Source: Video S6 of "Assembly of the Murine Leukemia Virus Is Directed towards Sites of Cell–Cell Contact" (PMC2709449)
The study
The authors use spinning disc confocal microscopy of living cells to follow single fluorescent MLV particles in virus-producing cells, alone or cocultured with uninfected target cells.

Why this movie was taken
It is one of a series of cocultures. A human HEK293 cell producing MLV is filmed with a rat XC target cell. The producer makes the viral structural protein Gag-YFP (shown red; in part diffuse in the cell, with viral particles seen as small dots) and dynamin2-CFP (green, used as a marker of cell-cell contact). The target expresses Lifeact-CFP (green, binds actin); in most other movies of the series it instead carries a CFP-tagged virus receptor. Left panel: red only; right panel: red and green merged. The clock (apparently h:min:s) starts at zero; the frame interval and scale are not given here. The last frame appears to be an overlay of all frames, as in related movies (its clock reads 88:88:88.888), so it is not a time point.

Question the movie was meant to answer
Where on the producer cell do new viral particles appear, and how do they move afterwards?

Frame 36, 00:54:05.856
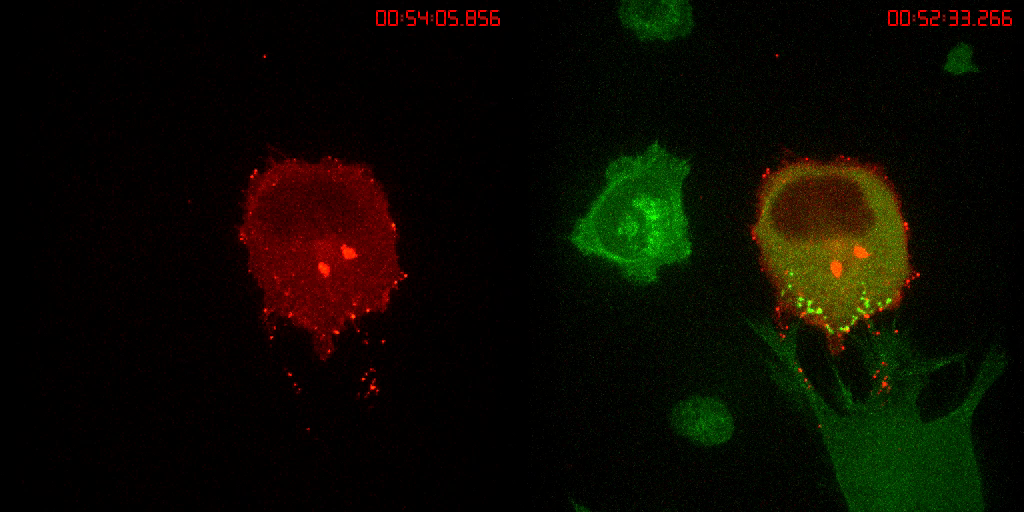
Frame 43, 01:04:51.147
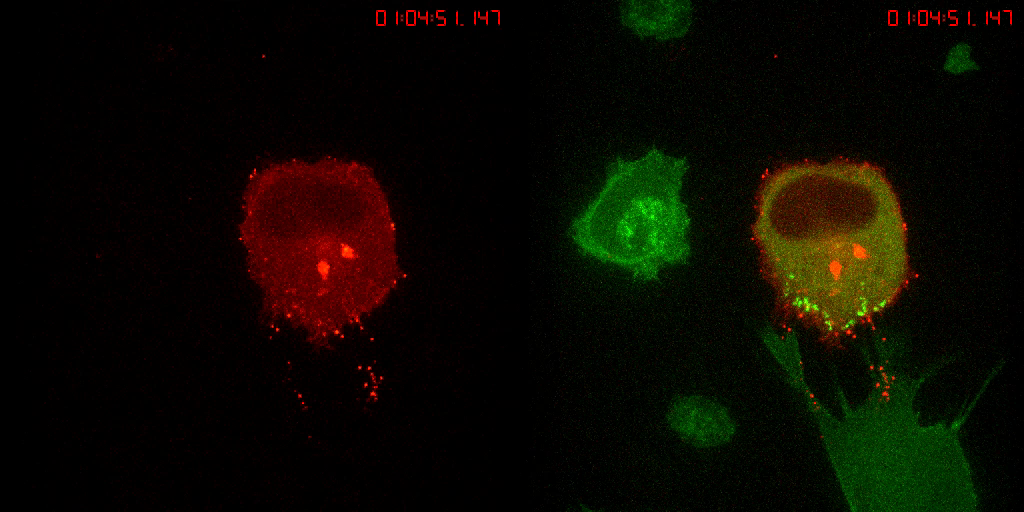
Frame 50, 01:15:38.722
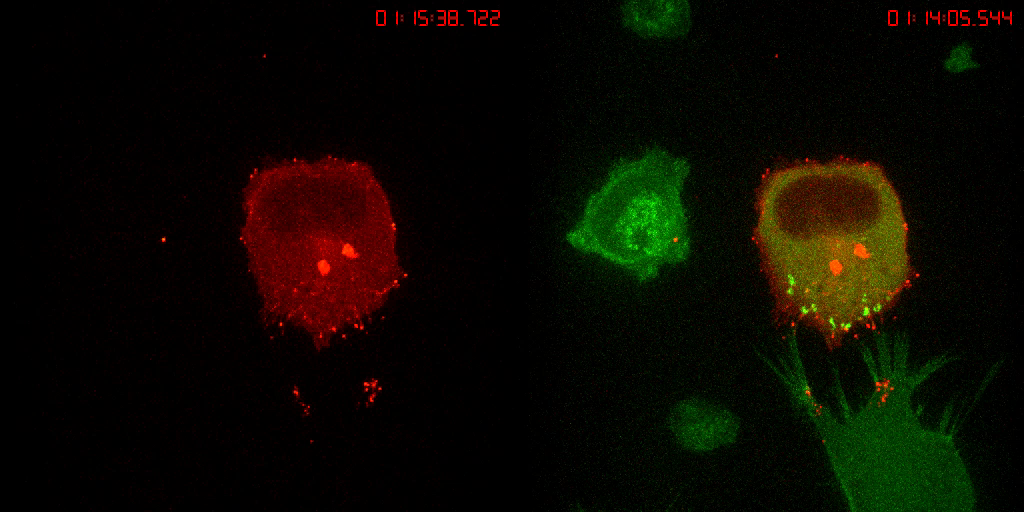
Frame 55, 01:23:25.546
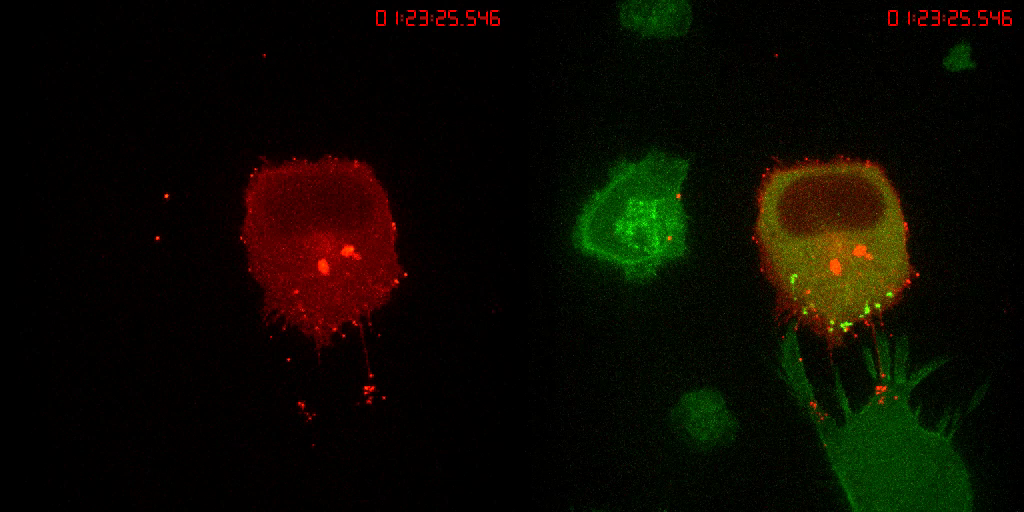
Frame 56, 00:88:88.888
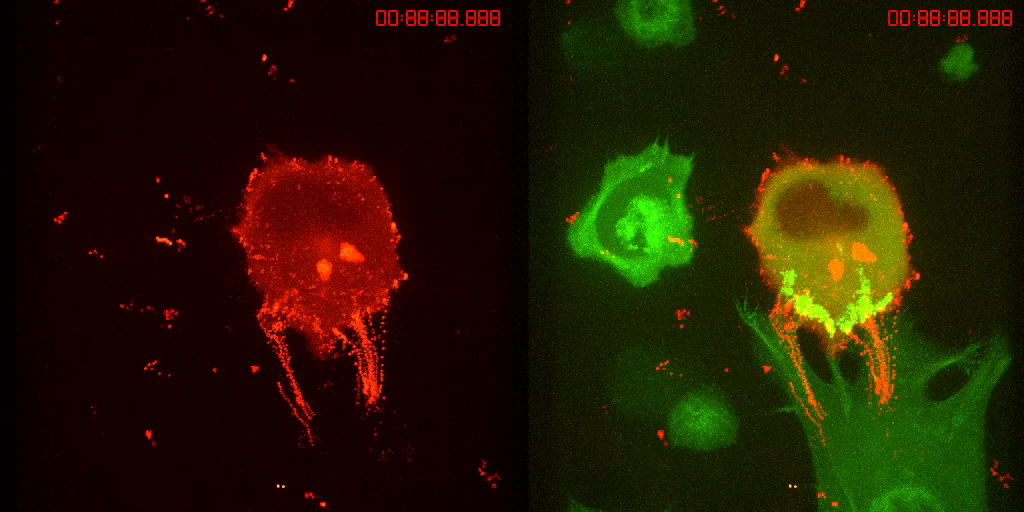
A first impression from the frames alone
A particle caught from the medium moves inward on a target cell without producer contact. Seen: at about 69 min a scatter of Gag-YFP spots appears just outside the neighbour's margin. By about 72 min a single dot sits just inside that margin. It then shifts a little further inward in every sampled frame to 83 min, while the margin facing the producer holds roughly still. My earlier note that such particles barely travel missed this small but consistent direction. Inference: this works as a built-in control. If centripetal drift also occurs on a cell with no producer bridge, the target alone can move bound virus, so neither producer threads nor web retraction is required. The pace looks similar to or somewhat slower than that of the early contact columns. It is one particle over about eight frames, and whole-cell drift must be subtracted.

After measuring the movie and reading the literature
Captured virus drifts inward on an untouched cell
One virus-like dot, apparently caught from the surrounding fluid, slid steadily inward by about 3 micrometres over 12 minutes on a cell that does not visibly touch the virus producer; what moved it was not tested.

What is untested comes first: nothing in this material tests what moves the dot. There is no drug, no receptor-negative cell and no marker for uptake, and my attempt to measure actin flow was inconclusive.

What is seen is one dot on one cell. The left-hand green cell does not visibly touch the virus producer. Until frame 45 no bright spot lies on its facing margin. In frame 46 five red spots appear there, and from frame 47 to the end one dot of steady brightness remains. The scatter is probably one diffusing particle photographed in successive focal planes and merged; that is inference.

The dot moves 13.7 pixels inward in eight intervals, with steps falling from 3.1 to about 1 pixel. With a scale derived from the paper's surface areas and the producer footprint, this is about 3 micrometres in 12 minutes. The cell's centroid and perinuclear texture shift by no more than about a pixel. The margin retracts about 3.4 pixels, contrary to the first reader, yet the dot's depth from it doubles. Drift and edge retraction do not explain the motion, and chance is unlikely.

The likeliest cause is the cell's own inward cortical actin flow, at about 60%. In dot-free frames the green texture at the dot's row shifts inward at 1.5 pixels per frame in the outer zone, close to the dot's 1.7. Against this, it is one of fifteen tests, p is only 0.05 uncorrected, neighbouring rows are flat or disagree, and two-dimensional correlation found no flow. Early uptake with slow internal transport remains possible. The neighbour's identity as a Lifeact cell is assumed.

As a built-in control it is weak. Another spot on the same cell is intermittent and not clearly inward. In four other movies 0 of 8 tracks far from the producer were directed, against 18 of 108 near it. Eleven long straight tracks below the producer in this movie move at 1.4 to 3 pixels per frame; the dot's mean lies in the lower half of that range. This permits, but does not show, a shared motor.

The source paper prints the streak, unmarked, in Fig 7J; the passages I read do not discuss it. The principle is known: the review PMC2777510 credits MLV with actin-dependent drift during entry, and cell-free papillomavirus does the same (PMC2518865). What remains new is only the setting, a broad margin of a bystander cell, seen once. It is a real movement and a tidy illustration, not a finding.

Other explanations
1. Whole-cell or stage drift: excluded (below 2%); centroid, perinuclear texture and a fixed spot stay within about 1-2 px.
2. Margin retraction dragging the dot: at most about 3.4-4 of 13.7 px; depth from the margin doubles. About 5% as main cause.
3. Random diffusion: 8 of 8 steps inward in x, straightness 0.91; about 3%, though this dot was selected for its consistency.
4. Early endocytosis and slow vesicle transport: about 20%. Not excluded; no internalisation marker, and 93 s sampling hides jumps. The smooth slowing path is less like jumpy transport (inference).
5. Motion up a sloping surface seen in z-projection: may be part of 1-drop flow or uptake; about 5% alone.
6. Something else: about 5%.
Separate cautions: the neighbour is not individually identified and could be a dynamin2-CFP cell lacking Gag-YFP rather than a Lifeact-CFP XC cell, in which case its green texture does not report actin. The lack of contact is judged at this resolution; a thin unlabelled thread from the producer cannot be ruled out. The bright dot could be an aggregate or debris.

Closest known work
Nearest opened: PMC2777510 (review, passages). It lists MLV with actin-dependent drifts on filopodia and microvilli during virus entry, citing Lehmann 2005, says viruses are pulled toward the cell body by actin polymerization and myosin II, and separates this from cell-to-cell transmission. Same: virus, inward drift on the receiving cell. Differs: filopodia and microvilli, not a broad margin.
PMC2518865 (opened, passages): cell-free HPV16 on HeLa, 2.2 um/min on protrusions, matching actin flow and blocked by actin and myosin II drugs; on the cell body most are immobile or in slow drift. Differs: other virus, about 8 times faster on protrusions.
PMC2171413, taken from memory to be Lehmann et al. 2005 (J Cell Biol): tried, not available; the paper's title was confirmed only in the reference list of a check.
PMC5299216 (abstract in search only): coated beads move rearward on fibroblast lamellipodia by actin turnover.
Left as new: only the setting, one dot on the broad margin of a bystander cell in an MLV coculture.

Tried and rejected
2D patch correlation to measure flow: 0 to 1 px at the dot, no flow resolved, although an edge patch followed margin retraction. A first kymograph including the dot's frames gave 2 px/frame at y 240; on dot-free frames 1.5 px/frame, p = 0.05, uncorrected, 15 tests. First pass at the fixed reference spot lost it through wrong coordinates; corrected in a check. Second landing as a replicate: too intermittent. Search for similar landings in S4, S5, S7, S8: 0 of 8 directed. Fig 7J scale bar rejected in favour of the Table S2 area. Duplicate green frames between f40 and f55: none. Corrected on review: the dot is not at the slow end of bridge speeds but in the lower half of their range (4 of 11 slower).

